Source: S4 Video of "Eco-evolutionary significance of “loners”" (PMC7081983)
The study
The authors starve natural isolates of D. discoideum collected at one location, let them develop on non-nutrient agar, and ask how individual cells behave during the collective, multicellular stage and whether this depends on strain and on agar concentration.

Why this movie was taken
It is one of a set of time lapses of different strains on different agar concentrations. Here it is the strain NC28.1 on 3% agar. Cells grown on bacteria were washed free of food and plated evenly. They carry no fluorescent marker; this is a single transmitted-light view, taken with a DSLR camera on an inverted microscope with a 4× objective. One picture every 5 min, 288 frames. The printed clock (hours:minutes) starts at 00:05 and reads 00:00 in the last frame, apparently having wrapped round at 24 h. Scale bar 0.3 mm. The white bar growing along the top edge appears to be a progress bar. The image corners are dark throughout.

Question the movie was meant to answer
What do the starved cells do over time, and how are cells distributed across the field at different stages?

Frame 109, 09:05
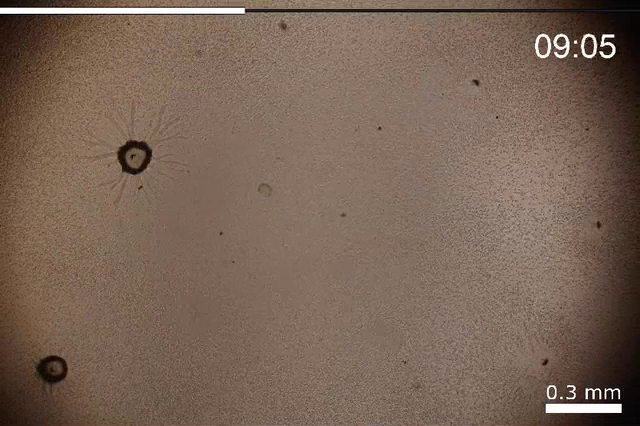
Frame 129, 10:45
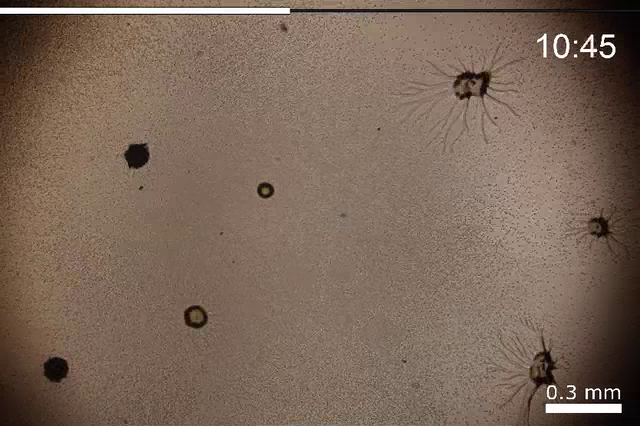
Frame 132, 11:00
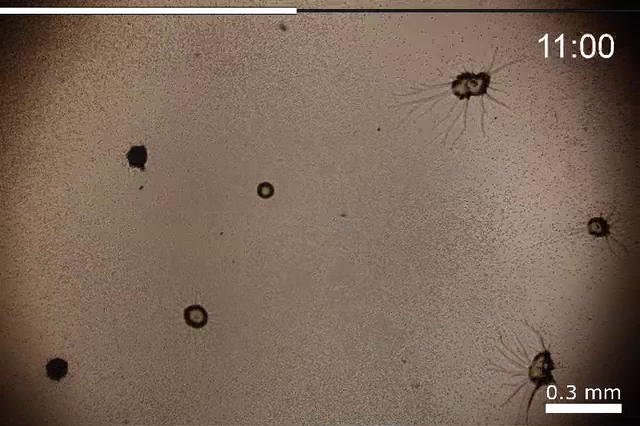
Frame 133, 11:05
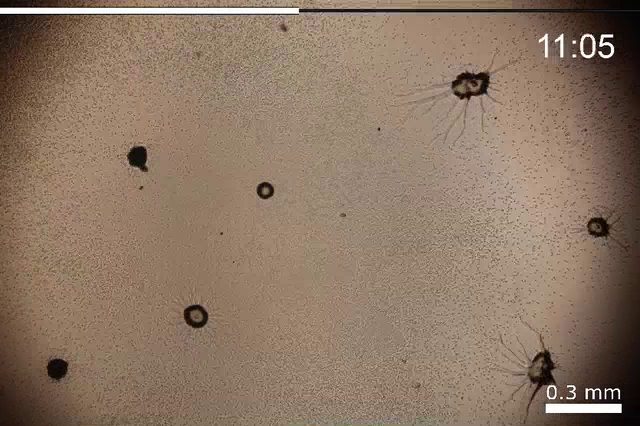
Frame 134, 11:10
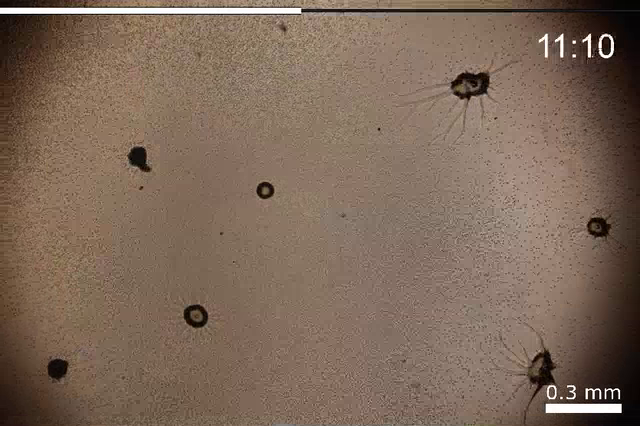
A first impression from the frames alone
Two starting patterns: a dark seed followed by streams, or a pale disc with almost no streams. Four centres (upper-left and the three right-hand ones) begin as a small dark spot, with radial streams appearing roughly 20-70 min later. The lower-left centre begins beside a leftover clump. The three mid-field centres instead begin as a faint smudge or pale round disc, then gain a dark rim and a dark core, and show short radial lines or none. All become opaque mounds and fruit. This suggests two routes to a mound within one clone in one field: relay-driven recruitment around a tight early clump, and slow local condensation with little long-range recruitment. Weak relay, lower excitability or late competence could produce the second route. Low mid-field contrast may hide early seeds and streams, but the last pale disc appears when single cells are much crisper, and it still shows no lines until about 16:35.

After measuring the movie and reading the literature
Two mound beginnings probably reflect imaging, not biology
In one field of starving amoebae, centres near the edges start as dark seeds with streams while three mid-field mounds seem to start as pale discs with few or no streams, but the middle of this movie is so low in contrast and so heavily compressed that it cannot show two kinds of start, and in a sister movie two of two centres checked pass from dark seed to pale disc.

The test the claim most needs went partly against it. If streams like those of the upper-left centre had existed around the mid-field mounds, would this movie show them? Implanted at mid-field contrast they are visible. After mild re-compression they survive at M1 in 3 of 5 frames but at M3 in none; after stronger compression they are almost or wholly lost at both. The movie's own compression setting is unknown, so 'no streams' is moderately supported for M1 and open for M3.

What is seen: of eight centres, four begin as dark seeds and gain streams 40-80 minutes later, one starts beside a clump, and three mid-field mounds first appear pale. The pale smudges are compression blocks, and a 55 um disc disappears for three frames and returns. Mid-field texture is 19-30 units, below the 41-218 sampled in the other movies.

The two looks are not two routes. The upper-left centre loses its spot and becomes a pale-centred ring. In S2, two of two centres cropped pass from dark seed to paler disc to mound, one with streams and one nearly without. In four aggregation centres followed closely in other movies, none began pale. The right-middle centre (dark seed) and M2 (pale disc) are the same size and both have short lines.

One measurement goes against this reading. A seed scaled to mid-field contrast stays mostly detectable at M1 under mild compression (5-9 SD), yet none is seen there. To hide it, compression must be stronger or the central optics non-linear; neither is shown.

Mound size does differ: four centres reach 123-134 um, M2 and right-middle 97-100, M1 and M3 69-74. That late mounds between established territories find few cells to recruit is my inference; relay strength, excitability and competence are untested.

The paper passages, Figs 1 and 3, S1-S3 Figs and S1 Text that I opened treat loner density, not how centres begin. The nearest opened paper is a simulation linking centres and streams to local cell density. After these checks, little is left as new: at most that one or two small mounds of eight show few streams. I put a separate condensation route at about 7%.

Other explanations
1) Two true routes, relay-driven and local condensation (about 8%). For: M1 lacks streams and a seed that mild compression would have left visible. Against: right-middle and M2 are intermediates, S2 centres cross the categories (2 of 2), pale starts are confined to the one low-contrast region. 2) One programme, but small late mounds truly recruit with little streaming (compatible with the main explanation; about 60% for M1, about even for M3). For: both end smallest, 69 and 74 um, a measure made when they are opaque. Against: streams at M3's contrast are erased by crf 26 and at both by crf 32. 3) Lower local cell density or more liquid in mid-field (cannot be tested here): the paper shows a water film lowers loner number (Fig 3), but nothing on how centres start. Weak relay, lower excitability and late competence need a cAMP reporter and faster frames.

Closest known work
Nearest opened: PMC6408547 (passages), a simulation in which centres arise in areas of higher cell density, a cluster must exceed a minimum size to become a centre, and streams follow from density-dependent wave speed. Same: centres differ within one population because of local heterogeneity. Differs: simulation; no streamless mound or pale disc in the passages read. What is left as new is at most an unquantified remark that small late mounds in one clone show few streams. Not opened, abstract openings only: PMC3341216 (drugs change aggregate size), PMC4164351 (stlA mutant, small territories), PMC3597604 (EGCG: no streams, stalls at loose aggregate), PMC6592521 (aggregate size in a mutant).

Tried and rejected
My first conclusion that the stream difference was robust rested on implants without compression; the re-encoding test narrowed it to M1. Radial score at 13-24 px around M1/M3 is dominated by the mound rim and was not used. Onsets from area thresholds at the field edge were contaminated by vignetting; seeds were dated by eye and local darkening. The S3 late small mound was rejected as a replicate: it is a broken stream fragment. Texture as a proxy for cell density was rejected as confounded by illumination. Five searches found no paper on within-field streamless mounds; weak evidence of absence.

